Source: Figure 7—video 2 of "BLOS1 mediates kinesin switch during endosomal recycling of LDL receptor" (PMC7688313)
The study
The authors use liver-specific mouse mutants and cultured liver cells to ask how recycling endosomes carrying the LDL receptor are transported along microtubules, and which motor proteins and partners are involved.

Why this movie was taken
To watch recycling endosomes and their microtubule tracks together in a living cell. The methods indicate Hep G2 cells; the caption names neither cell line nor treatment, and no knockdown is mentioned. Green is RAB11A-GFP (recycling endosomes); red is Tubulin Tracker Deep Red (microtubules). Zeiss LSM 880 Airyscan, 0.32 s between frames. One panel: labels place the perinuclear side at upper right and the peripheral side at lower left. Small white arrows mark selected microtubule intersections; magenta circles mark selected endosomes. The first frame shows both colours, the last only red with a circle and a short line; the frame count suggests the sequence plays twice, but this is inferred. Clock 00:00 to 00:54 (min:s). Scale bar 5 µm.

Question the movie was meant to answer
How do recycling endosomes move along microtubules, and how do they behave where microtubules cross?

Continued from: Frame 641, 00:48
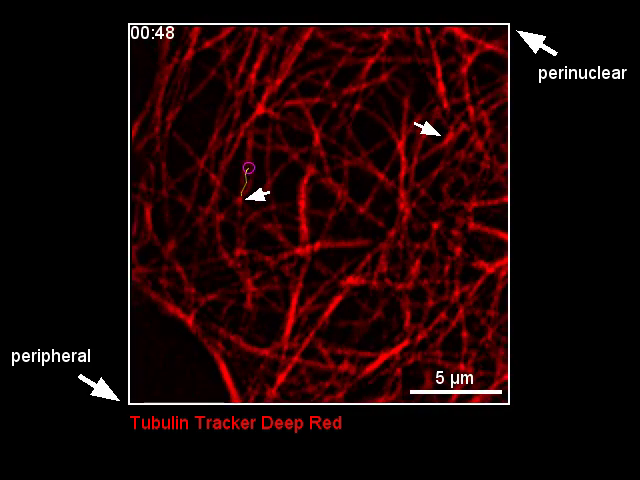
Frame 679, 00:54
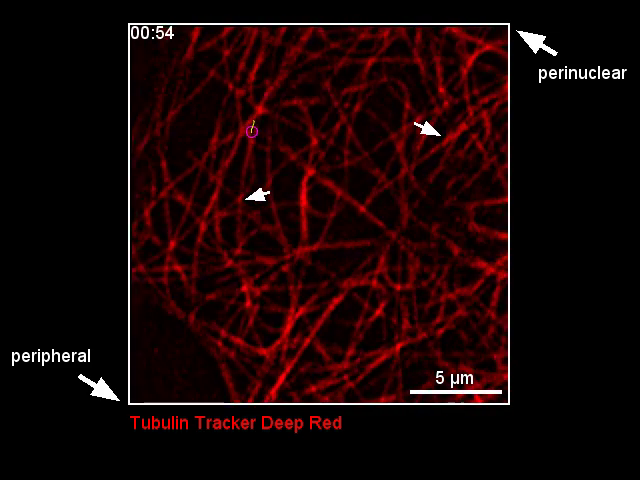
The second recycling endosome moves inward in bursts along its former outward route, then stalls before the microtubule junction. Its marker gains about 0.7 µm early on, nearly pauses from about 00:49 to 00:50, when the two-label view showed an oncoming RAB11A carrier reaching it, advances again by 00:51 and slows to a halt by 00:53, under 1 µm short of the junction and about 2.5 µm nearer the nucleus. Microtubules appear to continue from there into the junction, so the track probably does not end. The oncoming carrier, dynein pulling against remaining kinesin, or contact with converging filaments could give this burst-and-brake pattern.

By 00:54 the endosome slips back almost 0.5 µm. The junction itself stays in place, which argues against sideways drift, but the slip coincides with a focus change, so a real recoil remains uncertain.

The cell-edge and perinuclear-side bundles fade as the long diagonal filament sharpens along its length, mostly in the last step. This reverses the changes seen around 00:30, again favouring a changing focal plane over depolymerisation and regrowth. Beneath these reversals the fine mesh also changes slowly in one direction over the minute, so some real bending or turnover is possible.

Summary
Recycling endosomes carry receptors such as the LDL receptor back toward the cell surface along microtubules. In this cell, most RAB11A-positive carriers hold their place for seconds at a time, probably tethered, while two marked ones alternate runs, pauses and reversals. The first enters at about 00:05, runs outward some 3.5 µm, brakes into the crossing nearer the nucleus by 00:11 and holds for about 20 seconds. It backs off from about 00:32, then runs inward and leaves the field by about 00:40. The second appears at about 00:11, runs onto and past a parked RAB11A tubule at 00:15, crosses a microtubule junction near 00:16, and stops by 00:21 at the fork of a second parked tubule. It advances again from about 00:38, reaches the other arrowed crossing by 00:42 and holds until about 00:46. It then retraces its route, meets an oncoming carrier at about 00:51 and stalls before the junction by 00:53. The main tracks persist throughout. Kinesin outward and dynein inward probably drive these runs. The tubulin-only replay shows the same events, so it is not independent evidence.

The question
The movie answers partly. Recycling endosomes move in short, directed bursts in both directions, mostly at about 0.3 to 1 µm/s, and crossings allow several outcomes. The second passes a junction with brief slowing (00:15 to 00:17). The first pauses long at its crossing (00:11 to 00:32), then reverses (00:32 to 00:40). The second pauses for about five seconds at the other arrowed crossing and reverses (00:42 to 00:49). From other work, endolysosomes also pass, pause, switch or reverse at crossings, with pauses of about 6 s on average (PMC5482975), and vesicles carrying dynein and kinesin reverse after pausing without other regulators (PMC10662051). Reversal on one track looks likelier for the second; switching is not clearly shown.

Two selected endosomes cannot give frequencies. Motors and filament polarity are unseen. A recurring focus shift complicates positions, and some crossings may be filaments at different depths. The treatment is not stated, and a companion movie's caption points to reversal after outward pauses in KIF3A-depleted cells, so these reversals may not be the normal pattern.

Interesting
1. Carriers meet other RAB11A membranes with different results. The second passes one parked tubule without stopping (00:15), waits at the fork of another (00:21 to 00:38) and then moves along its stem, and merges with or passes an oncoming carrier before running on (00:49 to 00:51). Stalled cargo may act as a roadblock only sometimes, and contact may restart transport. Confidence is good for the encounters, low for their effect. Two RAB11A populations in different labels, tracked in fast 3D, would separate fusion, passing and blocking.

2. One tubule bends from about 00:39, and curls into a hook by 00:52, where a U-shaped microtubule already lay at 00:00. Tracks may shape recycling membranes. Confidence is moderate for the bending, lower for its cause. Acute microtubule depolymerisation or motor inhibition should straighten or prevent hooks if tracks and motors hold them.

3. The pool is held, but not fixed. About four fifths of the RAB11A-positive area is still occupied after 3 s, a little over half after 26 s and under half by 40 to 50 s, against about 13% by chance, while the tubulin pattern changes less. Branched tubules join and separate in place. Confidence is good for slow change, lower for its rate because focus varies. Longer 3D tracking during LDL-receptor recycling, with separate actin and microtubule disruption, would show what holds these carriers and what releases them.

